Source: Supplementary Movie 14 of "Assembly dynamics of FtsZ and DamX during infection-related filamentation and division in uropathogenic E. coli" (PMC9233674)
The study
Uropathogenic E. coli (strain UTI89) can grow into long filaments during bladder infection. The authors infect cultured human bladder epithelial cells in flow chambers, expose them to human urine to induce filamentation and bacterial release, collect the bacteria and image growth, division and two division-associated proteins, FtsZ and DamX.

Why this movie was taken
To follow DamX in living bacteria collected after infection and placed on an LB agarose pad at 37 °C. The bacteria carry plasmid pDD7, which makes DamX fused to the fluorescent protein mEos3.2 (induced with anhydrotetracycline) alongside their own DamX. Single greyscale panel, widefield epifluorescence; bright signal is mEos3.2-DamX in its green state. There is no separate membrane or DNA marker. Samples from infections contain both filaments and short rods. 13 frames, with a printed clock from 0 to 120 min, so about 10 min apart. Scale bar 10 µm.

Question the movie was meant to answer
Where is DamX in these bacteria over time, and how does its distribution relate to what the cells do?

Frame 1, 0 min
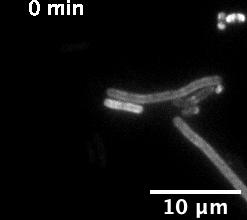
These are uropathogenic E. coli just taken from infected bladder cells, where some stopped dividing but kept elongating into filaments. Rich medium at 37 °C should let them grow and divide again. In E. coli generally, FtsZ forms a ring that recruits the division machinery. DamX arrives late: it spans the inner membrane, and its periplasmic SPOR domain binds glycan strands stripped of side peptides, which are exposed where septal wall is being remodelled. Other work also links DamX to infection-related filamentation. The movie asks whether DamX gathers at division sites as filaments return to rods.

At the start, neither filament shows a DamX band. One is about 13 µm long and the other runs out of view after more than 11 µm, yet mEos3.2-DamX is spread along both, with slightly stronger edges in places that fit a membrane location. So no established DamX-marked septum is evident, although FtsZ rings could be present unseen. A rod of about 4 µm beside the first filament is much brighter but also lacks a clear midcell band, probably reflecting cell-to-cell differences in plasmid expression. Small neighbouring cells carry concentrated spots, some at their ends; these could be recent division poles, DamX clusters or aggregates in unhealthy cells, and one frame cannot distinguish them.

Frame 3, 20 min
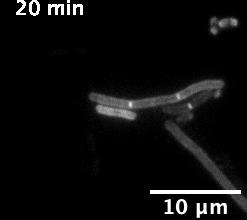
The filament beside the bright rod has committed DamX to two future division sites, so division is resuming before any visible separation. mEos3.2-DamX formed both crosswise bands within the first 10 minutes; by 20 they are still distinct but have already lost about a third of their signal, while the filament grew from about 13 to 15 µm. The bands split it into roughly equal thirds of about 5 µm, too regular for random clusters. This spacing fits Min and nucleoid positioning of FtsZ rings, although neither is labelled. Such rapid, paired arrival suggests that rings were already waiting and captured DamX diffusing in the membrane as septal wall remodelling began; both bands still span most of the cell width, so constriction is not evident.

A faint neighbouring cell now has a similar band near midcell, so its initial spot was probably an early division site, not an aggregate. The other filament and the bright rod remain unbanded: abundant DamX alone does not make a site. Signal drops even in cells that scarcely grow, so bleaching probably contributes, but the second filament dims only about a tenth from 10 to 20 minutes, less than the bands.

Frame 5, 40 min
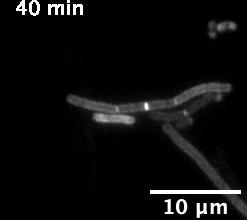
The filament has moved to a second round of division: DamX is leaving the first two sites and gathering at a new one exactly halfway between them. The original bands fade through 30 and 40 minutes, far more than the second filament dims, while the new one, absent at 30, is brighter than either by 40, so bleaching alone cannot explain their loss. The old bands fade without becoming clearly shorter across the cell. DamX is therefore not seen following a closing septum there; the first rings may be stalling or dismantling, or a flat septum may have closed without pinching the outer envelope while its stripped glycan was used up.

The middle segment, grown from about 5.4 to 6.5 µm, is now dimmer than both neighbours, having matched them at 30. The step is clear at the right-hand old band and slight at the left, where the bright rod's glow interferes. This favours a membrane barrier at the right-hand site, with the new ring draining a private DamX pool, although open but slow exchange is not excluded. The daughters remain end to end without visible gaps, so outer-envelope separation is unproven. The similarly long right-hand segment has no new band, so division is not synchronous.

The small neighbour's band also fades; the other filament and bright rod remain unbanded.

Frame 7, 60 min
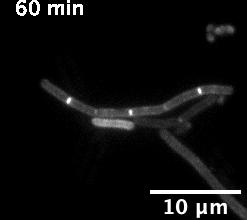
All three compartments of the filament are now in the second round of division, each with DamX at its own middle. The middle compartment came first, the right one had a bright band by 50 minutes, and the left, the shortest, went from a faint trace at 50 to a full band at 60. Bands appeared at roughly 6–7 µm, so size probably helps set the timing within each compartment.

As the outer compartments gained bands, their dispersed mEos3.2-DamX fell by about a quarter, to the middle compartment's level or below. This fits separate membrane pools, each drained by its own ring, but the outer compartments also lengthened by nearly a quarter, so dilution by growth could explain much of it. Bleaching should be minor, because the second filament dims by less than a tenth over the same 20 minutes. The middle band has become shorter across the cell, as expected if its septum is closing inward. The old sites keep only faint DamX, still spread across the width at the right one, and the daughters remain a chain.

The faint neighbour lengthens and bends at its fading site, which may now be a hinge. The bright rod barely grows, so its lack of a band may reflect poor growth.

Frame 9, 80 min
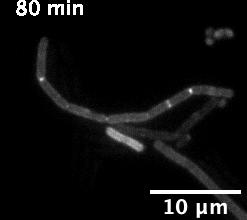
The chain is finishing its second round of division and beginning a third. The three second-round sites close in the order they recruited DamX: the middle band has shrunk to a spot by 70 minutes and is faint at 80, while the two outer bands stay bright at 70 and contract to spots only at 80. Shrinkage about 20–30 minutes after each band forms fits DamX riding an inward-growing septum, then leaving as septal wall work ends. The first-round bands, by contrast, lost most of their DamX while still spanning most of the cell.

The inner daughter of the right compartment has already placed a fresh DamX band at its middle, absent at 70, while its second-round septum is still marked. It did so at about 5.4 µm, so the 6–7 µm I linked to timing is no fixed threshold. The outer right and left-middle daughters show only weak, diffuse midcell signal, perhaps the start of recruitment, though a faint cell lies beside the former. Repeated halving outpaces growth (the chain lengthens from about 22 to 28 µm), shortening the compartments toward rods.

Bends at the outer second-round sites, sharper on the left, suggest weakened joints, but the daughters remain linked. The bright rod has not grown, and the other filament remains unbanded.

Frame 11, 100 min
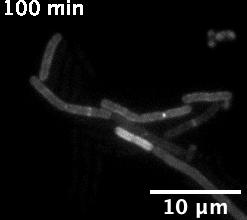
The chain is now breaking into shorter pieces at its second-round septa, so envelope separation has caught up with septum closure. The left and middle sites part by 90 minutes and the right by 100, and freed ends slide past one another as the cells grow. At the middle and right sites DamX had contracted and weakened in the frame before parting; at the left site a bright spot at 80 is gone by 90, when the cells have already parted, so the order there is unresolved. Separation probably depends on amidases that split septal wall; in other work these also strip the glycan that SPOR domains bind, and lytic transglycosylases then remove it (PMC7642682, PMC6895207).

Surprisingly, both older first-round junctions still appear joined, so the order of DamX recruitment does not set the order of separation. Their bands had faded before narrowing clearly, so those septa may have stalled or been incompletely processed; mechanical strain may also differ.

Third-round division continues: the earliest band brightens and contracts to a spot within 20 minutes, a left-middle daughter of about 5 µm gains a weaker band, and the outer right daughter keeps a faint trace at its middle.

The faint neighbour's halves now part at their hinge, after each formed its own band by 90 minutes; one has largely faded. The bright rod and other filament remain unbanded.

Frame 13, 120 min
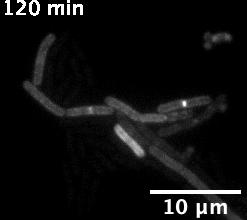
The former filament is now mostly rods about 3–6 µm long, dividing on separate schedules; the right first-round junction still holds two of them together. The outermost right daughter's faint midcell trace becomes a full-width DamX band by 110 minutes, strongest at the two cell edges, as expected of a ring seen side-on. By 120 it is more intense and only about 0.7 µm across a cell about 1 µm wide, so the ring is closing but has not reached the small spot seen at finished sites.

The right inner daughter's septum has finished: DamX sits at the end of one half at 110 and is nearly gone at 120. Its sister abruptly dims by 110, so the two no longer share one DamX pool; it may have slipped out of focus, though envelope damage is possible. The left-middle daughter's band peaks and then narrows and fades, and the left first-round junction now shows a notch and sharper bend, suggesting it is finally parting.

The faint neighbour's lineage completes the same sequence: one half splits by 110 at the site where its band had faded, while the other half's band contracts to a spot at 110 and fades at 120.

Two outer left rods reach about 5.5 µm without bands, so length alone does not trigger recruitment. The bright rod and the visible part of the other filament remain unbanded to the end, showing that return to division is heterogeneous.

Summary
DamX binds stripped glycan strands exposed in septal wall, so in other E. coli work its bands mark sites of active division. Here one filament left by infection resumed division within 10 minutes on rich medium. DamX, spread along the cell at 0 min, formed two bands that cut it into thirds at 10 min. These were already weakening at 20 and faded without clearly narrowing, as the middle compartment placed its own midcell band at 40; all three compartments had one by 60. Those second-round bands contracted to spots by 70–80 and weakened, and the cells parted there by 90–100. A third-round band began at 80 and closed to a spot by 100; others followed, leaving rods of about 3–6 µm by 120, two still joined at a first-round junction. The outermost right band was narrowing but not closed at 120. A faint neighbour divided twice by the same sequence. The bright rod barely grew, and neither it nor the visible part of the second filament formed a band.

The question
The movie answers this partly. It shows clearly where DamX goes: dispersed at 0 min, at the first two sites at 10–20, at successive compartment middles at 40–60, and at third-round sites from 80 to 120. Distribution follows division at the second-round sites, where band, contraction and then parting occur in order (40–100 min); fading before parting is seen at two of the three. Elsewhere the link is incomplete, because the first-round junctions lost most DamX by 60 yet stayed joined through 100. A DamX band therefore reports activity at a site, not separation. Without an FtsZ, membrane or wall marker, the movie cannot show what recruits DamX or when septa seal. Plasmid expression beside native DamX, dilution by growth and bleaching, strongest in the first 20 minutes, also limit comparison of amounts.

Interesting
First, at 40 min the middle compartment had become dimmer than its neighbours, with a clear step at the right old site and a slight one at the left. Septa may isolate DamX pools before daughters part. I am moderately sure for the right site; bleaching one compartment and watching for recovery from its neighbour would test it.

Second, second-round junctions parted by 100 min while first-round ones held; only the left shows a notch at 120. The first-round bands also faded at nearly full width, whereas later bands contracted. This is not a rule for filaments: in the companion filament of Supplementary Movie 13, first-round bands narrowed and one of those junctions parted by 70 min, before the second-round sites. Here the first rings may have stalled, or flat septa may have closed and been slow to split, or these junctions may bear less strain. The order is fairly certain in this chain, but the cause is a guess. FtsZ, wall and outer-membrane labels, amidase reporters and microfluidic channels that control bending could separate these.

Third, the bright rod and second filament stayed unbanded. They may be dormant or damaged, or excess DamX may hinder division in the rod, since overproduced DamX causes reversible filamentation in this strain (PMC4981707). The rod barely lengthened, though, and the second filament is dimmer, so one shared expression effect is unlikely. I have low confidence in any cause. Varying inducer dose while imaging FtsZ, growth and a viability dye over longer periods would help.

